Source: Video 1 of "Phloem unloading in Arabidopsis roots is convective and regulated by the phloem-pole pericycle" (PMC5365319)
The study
The authors combine live imaging of intact growing roots, electron microscopy and mathematical modelling to examine how solutes and large molecules leave the phloem near the root tip.

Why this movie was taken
It is part of defining the limits of the unloading zone in the protophloem, the file of sieve elements leading into the root tip. The transgenic line expresses HDEL-GFP (green), targeted to the ER of protophloem sieve elements by the sieve-element-specific MtSEO2 promoter; in young sieve elements it also outlines the nuclear membrane. Source leaves were loaded with esculin (blue), a fluorescent phloem-mobile probe carried to the root. "PSE zero" is the authors' name for the terminal protophloem sieve element of the unloading zone. Single-panel confocal time-lapse of a living root, green and blue overlaid; orientation is not stated. The printed clock runs from 3:47:28 PM to 4:30:28 PM, about 43 min. Scale bar 10 µm.

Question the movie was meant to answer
Which sieve elements in the file contain esculin, does this change over time, and how does it relate to the state of the GFP-marked ER and nuclear membrane in each cell?

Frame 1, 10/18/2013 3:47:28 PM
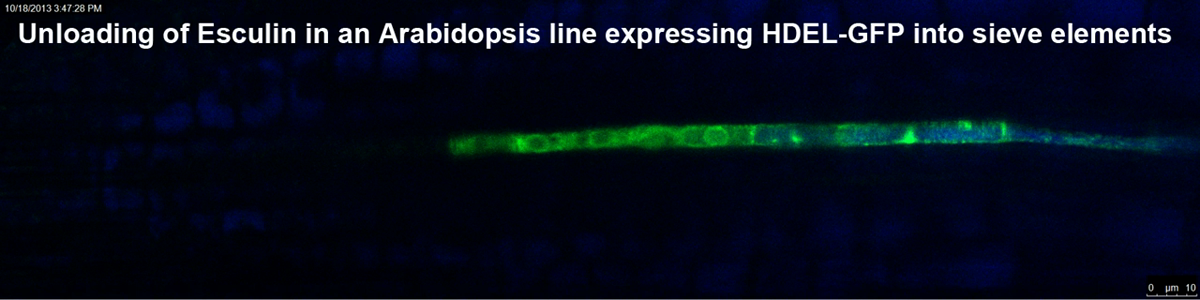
The protophloem is a single file of sieve elements feeding the root's growing tip, and this frame catches its cells in successive stages of maturation. In roots generally, a differentiating sieve element loses its nucleus, clears much of its cytoplasm, presses its remaining ER against the wall and opens pores in its end walls. Pressure-driven sap from the leaves can then flow through, and solutes leave through plasmodesmata into neighbouring cells.

HDEL-GFP reports that remodelling, while esculin reports which cells the phloem stream reaches. The youngest GFP-expressing cells still have nuclei, seen as rings of nuclear envelope within ER-filled cytoplasm, so the tip probably lies beyond that end of the file. Farther back the rings disappear, and the ER is reduced to a thin peripheral layer with bright aggregates, including a large wedge against one side wall.

Esculin already fills the lumen of these older elements and the thinner strand behind them, which probably delivers it. It falls in steps toward the tip: the last cell with a nucleus before the enucleate elements holds only a faint trace, roughly a quarter of the level next door, and still younger cells sit close to background. Bulk import therefore seems to end near the transition to enucleate cells, with a little leaking one cell farther. Weak signal in surrounding tissue could be unloaded esculin or autofluorescence. The movie will test whether this boundary moves as the next cell matures.

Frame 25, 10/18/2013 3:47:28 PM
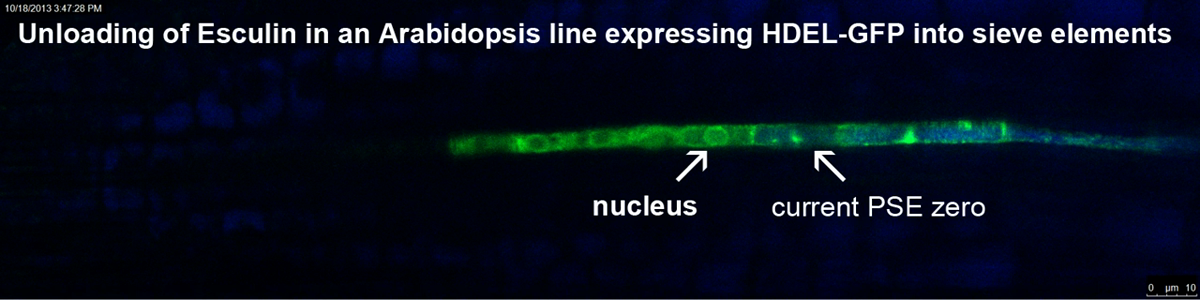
No time has passed on the clock and the cells are unchanged, but the authors' labels now place the boundary between importing and still-differentiating cells. The labelled nucleus has a complete HDEL-GFP ring, so this cell still has its nuclear envelope. A dimmer, ER-poor space beside it is probably a vacuole. Its neighbour on the mature side, apparently the cell marked as PSE zero, shows no such ring; its ER is mostly peripheral with a few bright clumps, and its esculin is fainter than in the older elements behind it.

The change from nucleated to enucleate thus falls within about one cell length, matching the steep drop in esculin. The drop is not absolute, since the nucleated cell carries the faint trace noted above while younger cells expressing as much GFP do not. Esculin is small enough to pass narrow plasmodesmata, so the trace could have crept in before true sieve pores open; light from the bright neighbour could add to it. A still image cannot show whether narrow end-wall pores, resistance from remaining cytoplasm, or both hold back the rest. "Current" implies that the terminal position is temporary, making this nucleated cell the obvious candidate to take it over.

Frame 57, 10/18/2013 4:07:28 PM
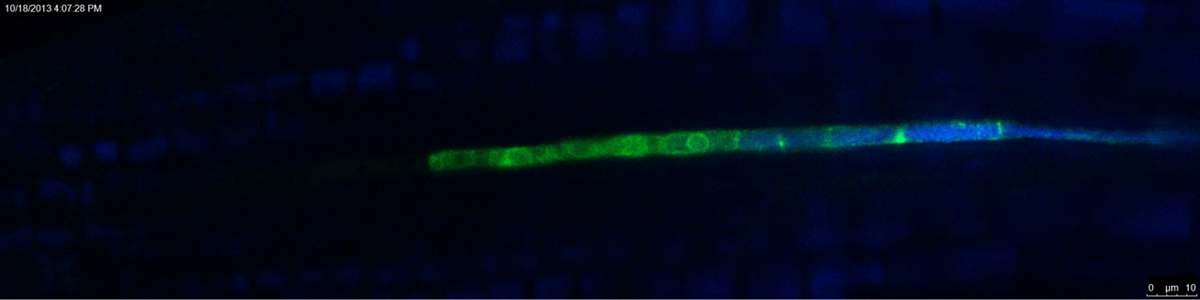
The phloem has delivered more esculin over these 20 minutes, but the main drop in import has stayed at the same wall. Esculin has brightened in the enucleate elements, most strongly in the oldest GFP-marked one. It fills PSE zero along its length, then falls to about a third at the end wall facing the nucleated cell. That cell keeps its intact HDEL-GFP ring, and its faint esculin has risen roughly in step with the supply, on both sides of the nucleus and right up to its far wall, while younger cells stay near background. The junction therefore leaks but strongly restricts entry. This supports a partial developmental barrier, probably end-wall pores that are still narrow, cytoplasmic resistance, or both.

Esculin also falls stepwise along the file, with one drop at the ER wedge, which may therefore sit at a cell junction rather than midway along a wall. Unloading and end-wall resistance could both produce this gradient. A slight refocus could exaggerate the brightening and explain the shrunken ER aggregate in the oldest element. Neighbouring tissue brightens only slightly, and glow from the file could account for it, so unloading itself is not directly visible.

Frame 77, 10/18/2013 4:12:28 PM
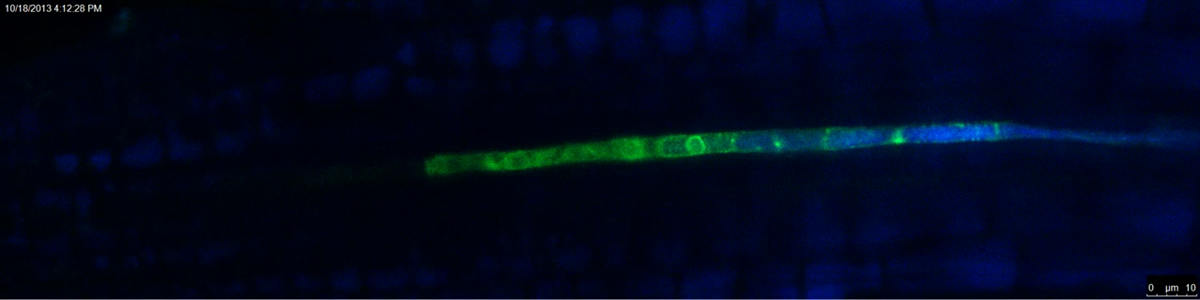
The import pattern holds for another five minutes: esculin fills the enucleate elements and PSE zero, then drops at the wall facing the nucleated cell. That cell's faint esculin creeps up a little although PSE zero does not brighten, so slightly more may be passing the junction. The stepwise decline along the file also persists, as do the ER clumps in the enucleate elements, so these older cells look stable on this timescale.

The nucleated cell is starting to change. From about 4:10 its HDEL-GFP ring shortens along the file, from roughly 4.5 to 4.0 µm, and by the end of the interval it is also brighter and more sharply drawn. The nuclear envelope appears to be compacting before it is lost; shrinkage of the nucleus before it disintegrates is described for sieve elements elsewhere [PMC10489895]. The ER in the surrounding cytoplasm has not visibly thinned, so general clearing cannot be claimed yet. The extra sharpness could come from focus, but the gradual shortening over several frames is harder to explain that way. Surrounding tissue brightens slightly, too little to establish unloading.

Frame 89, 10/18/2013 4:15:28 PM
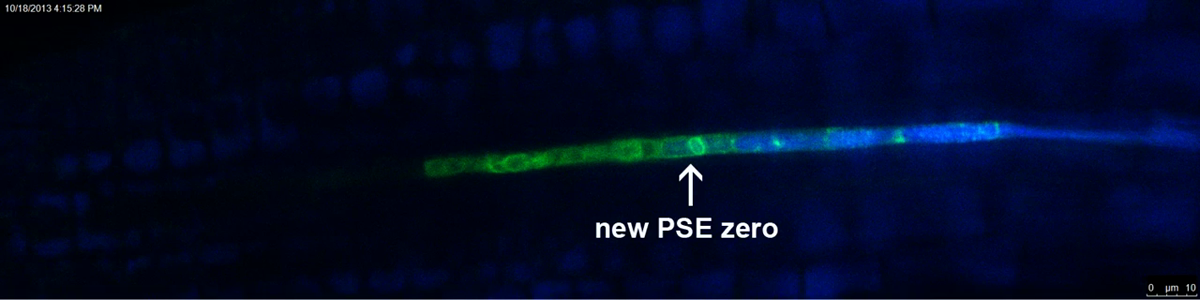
A stronger wave of esculin arrives from upstream, and it lifts the terminal cells with it. From about 4:13 the feeding strand, the older elements and PSE zero all brighten, PSE zero nearly doubling in three minutes. The nucleated cell brightens in the same proportion, on both sides of its nucleus, and the authors now label it the new PSE zero. It still holds only about two-fifths of its neighbour's signal, so the wall between them continues to restrict flow; this gain needs more supply, not necessarily wider pores. The next younger cell lifts barely above background.

The HDEL-GFP ring is still complete but keeps narrowing along the file, to about 3.4 µm, and is now taller across the cell than it is long. Esculin is thus entering a cell whose nuclear envelope is still closed, and nuclear loss does not have to come first. In other work, sieve-pore opening is reported around the time of enucleation, and sieve plates still form in mutants that fail to enucleate, so the two steps can be controlled separately [PMC6409547]. Esculin beyond the nucleus, ending at the cell's far wall, argues against simple blur from the neighbour.

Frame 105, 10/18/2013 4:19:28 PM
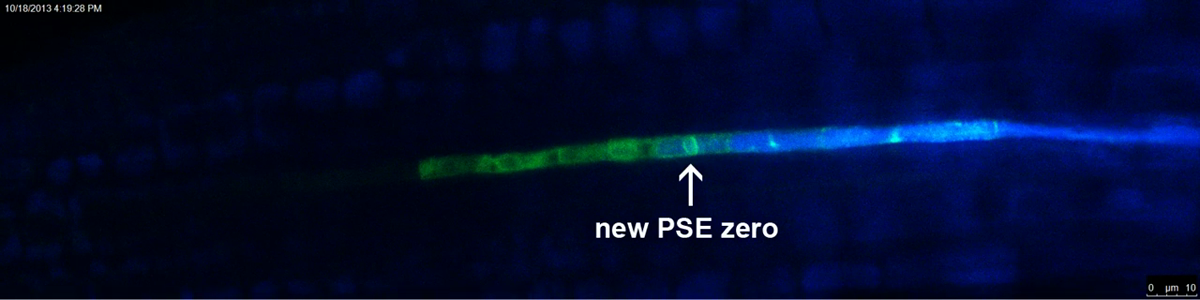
Esculin is now moving into the new PSE zero more clearly, filling the lumen on both sides of its nucleus. The older elements and the strand feeding them keep brightening over the same four minutes, so greater delivery contributes. But the new PSE zero gains more than its neighbour in proportion, rising from about two-fifths to half of the former PSE zero's level, although that comparison is becoming rough as the older elements near the display's ceiling. The junction is probably becoming more conductive, through pores that are opening or cytoplasm that is clearing, while the remaining step shows that it still resists flow. In the next younger cell a faint signal now stands above its flanks, separated from the new PSE zero by a darker gap, so a trace may be slipping one cell ahead.

The HDEL-GFP ring has narrowed further, to about 3.0 µm along the file, while still spanning the cell. The nucleus is probably flattening as the cell matures. The surrounding ER dims only as much as in the younger cells, so that change is more likely focal than clearing. Tissue beside the older elements brightens by roughly a quarter, and more next to the file, which could be unloaded esculin but could also be glow from the file.

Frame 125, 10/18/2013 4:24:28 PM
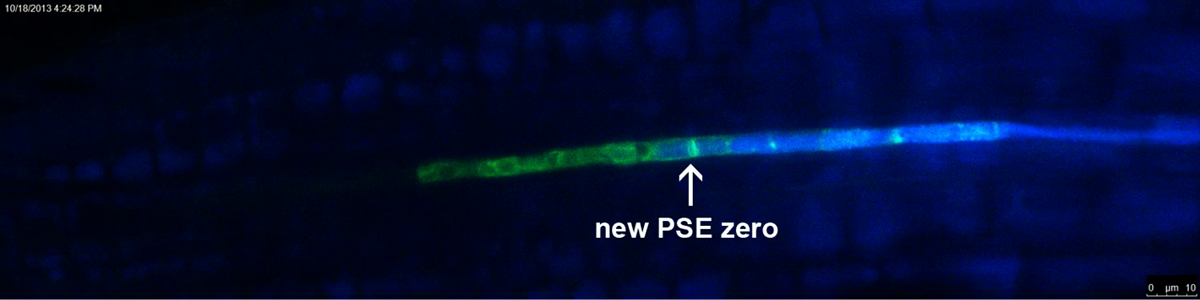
The new PSE zero keeps its esculin while its nucleus flattens further. The HDEL-GFP envelope, about 3 µm long along the file five minutes ago, shortens to about 2 µm and now reads mostly as a bright bar across the cell. One moment near 4:21 shows only a thin line and the next a ring again, which is a focal jump, but from then on the narrowing is steady and the rounded outline never returns. The nucleus is probably collapsing lengthwise, with its envelope still present.

Esculin lies on both sides of that bar and falls steeply beyond it, though the next younger cell keeps its weak signal behind a darker gap. That cell resembles the present PSE zero at the start of the movie, with a nucleus and a trace of probe. The feeding strand brightens, then dims, which weakens my earlier inference of steadily rising delivery; focus or fluctuating supply could explain it. The new PSE zero and its neighbour rise and dip with the strand yet end slightly brighter than they began. The terminal cell is thus coupled to the stream, as expected if the junction conducts, but focal changes prevent a firmer conclusion.

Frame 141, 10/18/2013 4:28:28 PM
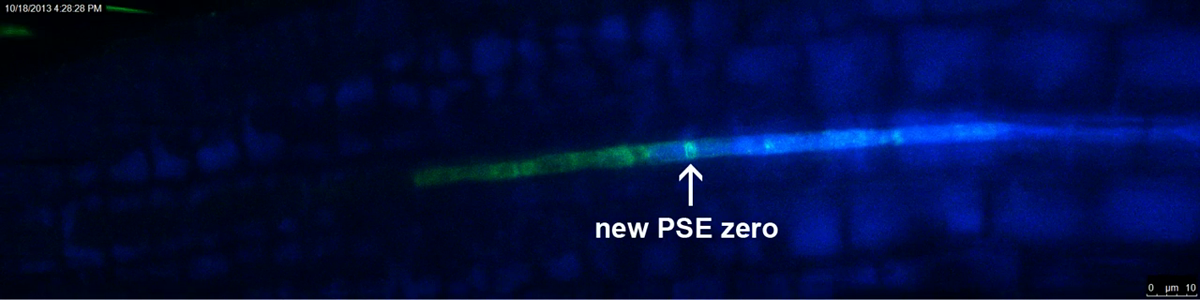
The handover to the new PSE zero deepens: after a brief dip, esculin on both sides of its nuclear remnant rises by about a quarter, although the feeding strand is dimmer than at the start of the interval. Filling therefore no longer simply follows the brightness of the strand, as expected if the junction has become more conductive. The next younger cell also creeps up but stays several-fold dimmer, so a steep limit remains at its boundary even though exclusion is not complete.

The nuclear remnant has stopped narrowing for now. It stays about 2.2–2.6 µm long along the file and nearly spans the cell, sometimes as two close faces or a slim ring, so the envelope looks flattened rather than broken. It stays bright while ER detail in the younger cells and the clumps in older elements soften, so blur alone did not make it.

The younger nuclear outlines fade together, which points to a drifting focal plane and should not be read as maturation. Large cells well outside the file brighten markedly, far more beside the older elements than toward the tip. That pattern fits esculin spreading from the unloading zone, but new cells coming into focus and glow from the file could produce part of it.

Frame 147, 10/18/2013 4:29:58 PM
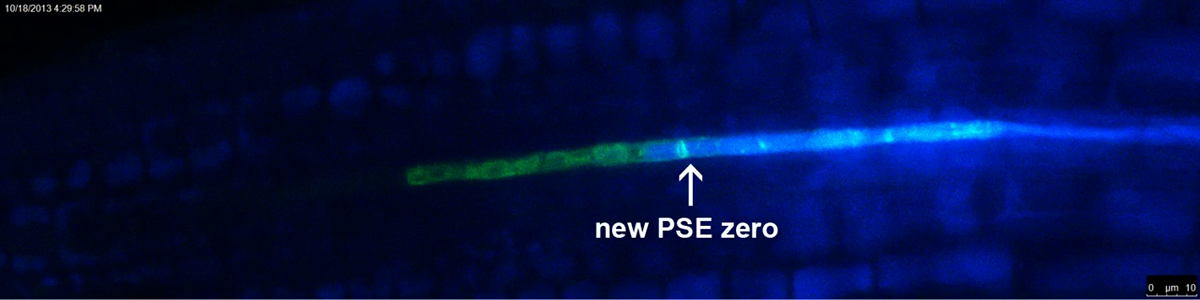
The import limit stays at the same junction over these 90 seconds. Esculin fills the new PSE zero on both sides of its HDEL-GFP bar, and drops steeply to a weak signal in the next younger cell, whose nuclear outline is visible again. The neighbouring elements therefore remain in distinct states: one conducting while it still carries a flattened nucleus, the next nucleated and receiving little probe.

The younger cells' ER outlines, the feeding strand and the oldest element all sharpen or brighten in one step near 4:29, while different outer cells come into view. That is mainly refocusing, and it confirms that the younger nuclei were never lost. Once focus has settled, however, the new PSE zero goes on brightening for another minute while its nuclear bar and the younger ER change little, so some further filling is probably real.

The remnant spans the cell as a slim bar of about 2 µm, made of two closely spaced envelope faces. The nucleus looks flattened, with no visible envelope breakdown. Final nuclear loss and full opening of the next junction remain unseen, and unloading into surrounding tissue is still unresolved.

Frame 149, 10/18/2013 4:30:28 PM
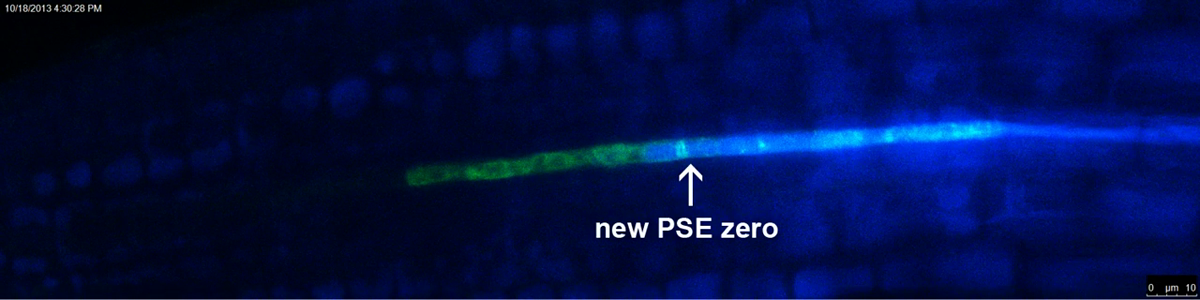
The system changed little in these last 30 seconds. Esculin still occupies the new PSE zero on both sides of its slim HDEL-GFP nuclear remnant and now looks nearly as bright there as in the former PSE zero, though the older cells are at the display's limit. The next younger cell, which keeps its ER-rich contents, holds roughly a quarter as much. The junction behind this terminal element therefore conducts, while the one ahead passes only a little.

Over the 43 minutes, the unloading zone gained one terminal element. Esculin was present as a trace before the handover and rose while the nuclear envelope was still intact; the envelope then flattened but was not seen to disappear. Pore opening and clearing of the cell are probably overlapping steps, although the pores themselves are not resolved. One handover cannot establish a regular rate.

A diffuse esculin haze flanks the older elements, where unloading could occur, and it has built up severalfold since the start. It could include out-of-focus light from the bright file. This movie locates the limit of import better than it shows export into neighbouring cells.

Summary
The protophloem delivers leaf-derived solutes through a file of maturing sieve elements, and cells receive esculin according to how well they connect to the conducting stream. At 3:47 PM, esculin filled the older, enucleate elements and PSE zero, then dropped sharply; the next cell, with a complete HDEL-GFP nuclear ring, held only a trace, about a quarter of PSE zero's level. By 4:07 all these cells were brighter and the nucleated cell held about a third, so the junction leaked but restricted entry. A wave of delivery from about 4:13 lifted the whole file. By 4:19 the nucleated cell, now labelled the new PSE zero, had about half its neighbour's level, and by 4:30 it looked nearly as bright, though the older cells were at the display's limit. Its nucleus shortened along the file from 4.8 µm at 3:47 and about 4.4 µm at 4:07 to 3.0 µm at 4:19 and 2.0–2.6 µm after 4:25, while still almost spanning the cell. From about 4:19 the next younger cell in turn showed a trace. The importing zone thus gained one cell. Pore opening and nuclear flattening probably overlapped, but pores were not resolved. Surrounding tissue brightened severalfold beside the older elements, which fits unloading but may include focal glow.

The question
The movie answers the question partly. Esculin fills the enucleate elements up to PSE zero at 3:47 and is already faintly present in the adjacent nucleated cell. That cell's share grows most clearly between 4:15 and 4:19 and it remains the terminal well-filled cell through 4:30. Older importing elements have mostly peripheral ER with bright aggregates, whereas cells with little or no esculin retain nuclei and ER-rich contents. The new PSE zero is intermediate: it imports esculin while its nuclear envelope persists and flattens. Complete nuclear loss is therefore not required for entry. This agrees with reports that sieve plates form even when enucleation fails [PMC6409547]. The boundary is graded rather than absolute. One handover, changing focus and unresolved pores leave the general rule and the cause open.

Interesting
1. The importing elements may elongate while conducting. Between 3:47 and 4:30, the distance from the mature end of the GFP-marked file to the monitored nucleus grew by about 7%, most of it before 4:07, while the younger segment lengthened by only 2–3%. Confidence is low to moderate, since nuclear movement or tilt could contribute. Tracking marked end walls in three dimensions would test it.

2. The nucleus flattens across the cell before its envelope breaks down: its length along the file roughly halves between about 4:10 and 4:25, then holds, while its extent across the cell falls only slightly. This narrowing begins before the main rise in esculin. Confidence in the change is good, but rotation could contribute. Rapid z-stacks with chromatin and envelope markers would test it, and blocking phloem supply would show whether flow influences collapse.

3. Esculin drops in steps along the file, especially at 4:07, near end walls and the ER wedge, and the steps continue into the nucleated cells: the next younger cell at 4:30 holds about the same fraction of its neighbour's signal as the handover cell did at 3:47. Individual junctions may resist flow, or unloading may deplete successive elements, and a small probe may seep through plasmodesmata ahead of pore opening. Confidence in the steps is moderate, but low in their cause. Photobleaching single elements, combined with electron microscopy of their pores, could separate these.

